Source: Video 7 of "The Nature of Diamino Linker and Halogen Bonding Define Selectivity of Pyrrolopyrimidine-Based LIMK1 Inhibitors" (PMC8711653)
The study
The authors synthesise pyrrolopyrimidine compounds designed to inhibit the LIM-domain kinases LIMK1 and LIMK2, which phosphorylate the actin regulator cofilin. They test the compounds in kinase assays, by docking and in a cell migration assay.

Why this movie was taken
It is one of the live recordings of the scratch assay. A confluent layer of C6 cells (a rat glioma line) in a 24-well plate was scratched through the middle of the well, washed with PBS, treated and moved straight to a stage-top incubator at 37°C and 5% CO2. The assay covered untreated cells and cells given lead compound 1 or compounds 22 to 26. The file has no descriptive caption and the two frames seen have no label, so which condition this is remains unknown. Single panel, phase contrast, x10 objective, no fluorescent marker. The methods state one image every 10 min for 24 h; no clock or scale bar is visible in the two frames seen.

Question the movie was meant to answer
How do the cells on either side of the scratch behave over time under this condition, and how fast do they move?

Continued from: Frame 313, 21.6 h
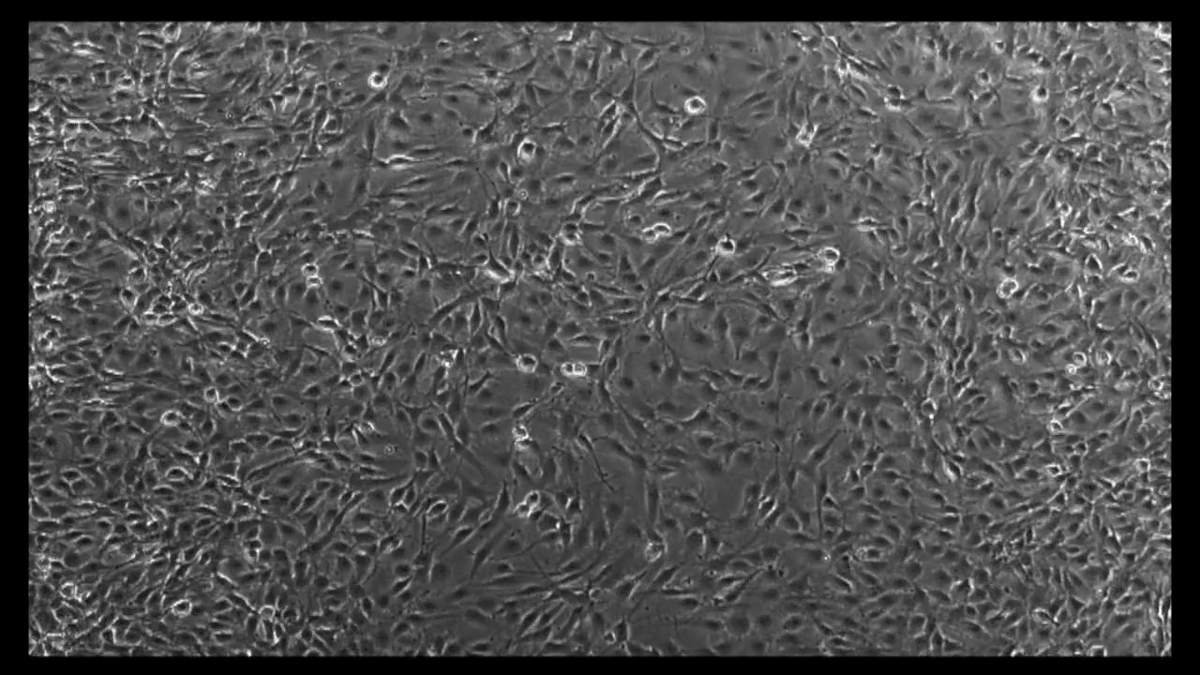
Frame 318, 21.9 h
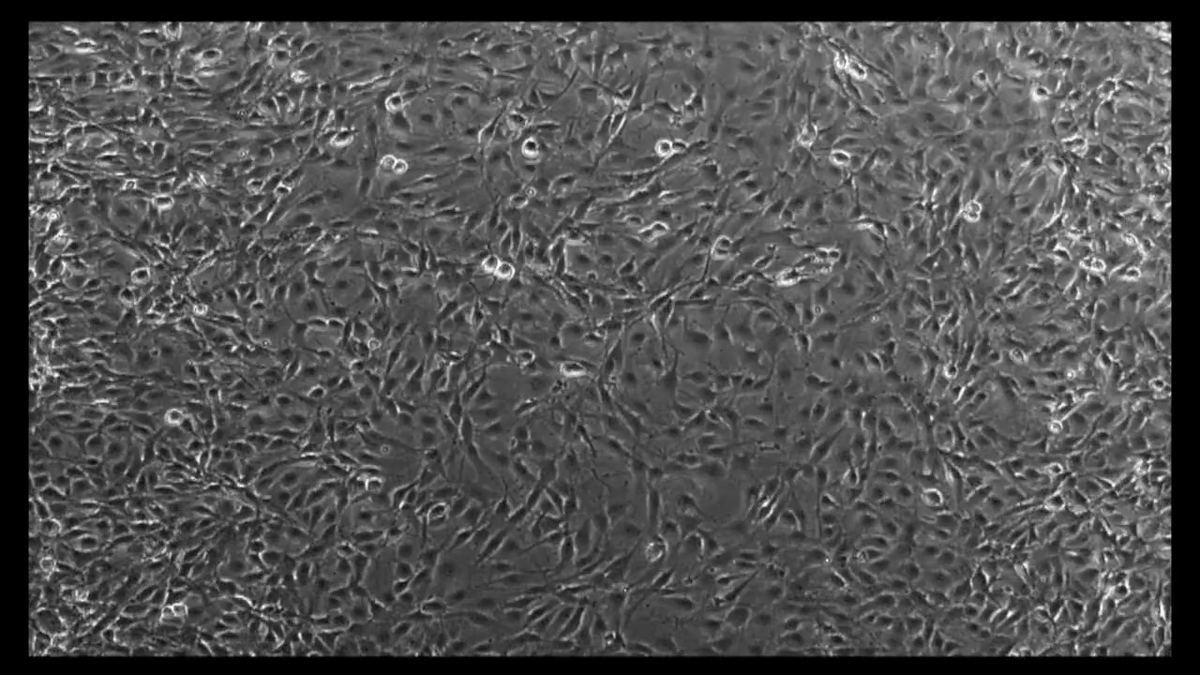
C6 cells keep dividing across the covered scratch, while net movement remains slight. In the upper bridge, the cell that had newly rounded by 21.6 h is paired by 21.8 h and loses its bright edges by 21.9 h, confirming mitosis. Two others, one an elongated cell that draws into a large oval, round by 21.8 h and pair by 21.9 h. In the sheet beside the bridge, a teardrop-shaped cell likewise becomes a pair. Low in the bridge, several round or paired cells have flattened among their neighbours, probably as daughters rebuild adhesions. With one image every 10 min, rounding to pairing here takes about one step.

The sparse spaces there stay thinly covered, so cytokinesis adds cells faster than they redistribute. With neighbours on all sides, persistent migration is probably limited by contact rather than by loss of actin function. The inert round body low in the bridge is unchanged. LIMK status remains unknown.

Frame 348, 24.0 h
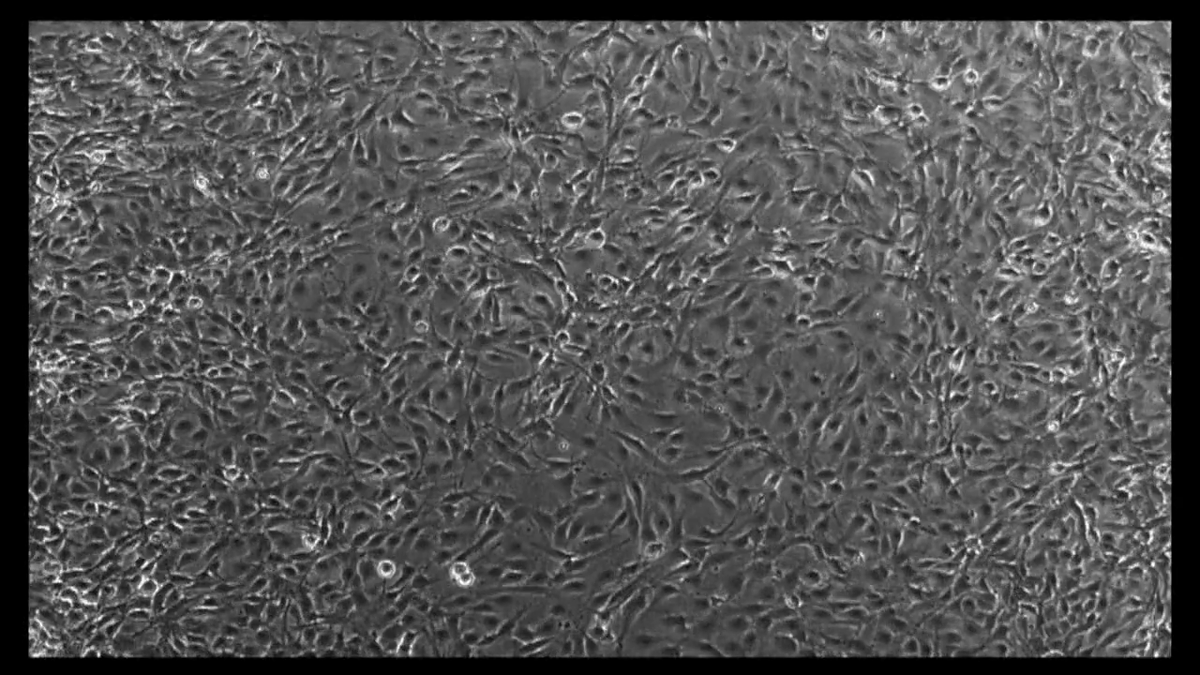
C6 cells finish covering the bridge, and closure is now local respreading plus division rather than migration of fronts. The small bare patch beside the middle of the bridge persists until 22.6 h; cells round and divide at its edge around 23.0–23.3 h, and elongated cells occupy it by 23.7 h. Daughters probably spread into this free space as they rebuild adhesions, helped by neighbours. Nearby cells gather into a denser knot, while the lower bridge remains sparser, with broad cells and long spindles.

Mitosis continues: a large sphere at 22.3 h is paired by 22.6 h and flat by 23.0 h, and another loose cluster rounds in the sheet beside the upper bridge, mostly flattening by 23.3 h. Near it, one round cell stays put without dividing and looks granular, so it may be dying. The inert body low in the bridge, unchanged since 0 h, is now surrounded by spread cells.

The fronts thus met by about 14 h and cover almost everything by 24 h, but without a matched control this cannot reveal LIMK status.

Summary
C6 glioma cells closed the scratch by loosely coordinated migration, with division adding cells. Free space lets front cells polarise; actin polymerisation pushes protrusions forward, and adhesion and myosin move the body. LIMK tunes this cycle by inactivating cofilin, and LIMK inhibitors slowed migration of other glioma cells (PMC4253441), but phase contrast shows none of these molecules.

The gap fell from two thirds of the field at 0 h to a third at 7.0 h and a fifth at 10.7 h, almost steadily. Leaders broke from their neighbours, and one solitary cell crawled alone about twice as fast as either front, then reversed (9.5–12.4 h), suggesting weak cell–cell adhesion. Front cells retracted, rounded, divided and respread within tens of minutes. The gap held at an eighth of the field around 12.5–13.3 h, and the fronts met at about 13.7–14.2 h. Remaining patches then filled by local spreading, migration and division, with small bare areas at 18.8 h and almost complete cover at 24.0 h.

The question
The movie answers the question partly. It shows clearly how the cells behave: both fronts advance by a similar distance (0.0 and 7.0 h), raggedly and with single leaders (7.0 and 10.7 h), then merge into a bridge (18.8 and 24.0 h).

Speed is available only relatively. The gap loses about 5% of the field width per hour in the first 3 h and about 4% per hour afterwards, so each front gains roughly 2–2.5% per hour. Without a scale bar this cannot be converted to µm/h. The condition is unlabelled. Of five companion recordings, also unlabelled, two still have roughly a fifth and two fifths of the field open at 24 h, and three close. This one loses the most gap in 7 h, about 31% of the field against 10–28%. Migration is therefore not strongly blocked here relative to those wells, but without a labelled control and matched density this cannot say whether LIMK was inhibited.

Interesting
1. Mitoses cluster in space and time, most clearly near the upper bridge at 20.7–21.6 h. Fresh space, or the scratch itself, may have released crowded cells into the cycle together. The clustering is visible, but its cause and statistical significance are uncertain. FUCCI reporters and comparison with random timing, in scratched and unscratched wells, would test this.

2. Front cells divide, then elongated cells, probably the daughters, point into the gap (6.5–7.0 and 10.1–10.7 h). Polarity may be rebuilt from the free edge rather than inherited. Confidence is moderate, because daughters were not tracked individually. Nuclear labelling with lineage tracking, plus Rac or Golgi reporters, would test it.

3. Cells repeatedly arch around bare bays (5.7–6.2 and 9.1–10.7 h), and some patches last for hours. One arch opened when a cell in it rounded to divide (6.3 h). Myosin tension between separated adhesions could shape these arches and delay filling; poor attachment to the plastic is an alternative. Confidence is low to moderate. Traction force microscopy, blebbistatin and uniformly coated surfaces could separate these explanations.

4. One cell in the leaders' sheet rounded at about 5.8 h and stayed round until about 17.5 h, while neighbours divided within tens of minutes. Prolonged mitotic arrest or death could explain it. Confidence is low for a single cell; a chromatin label and a death dye would decide.

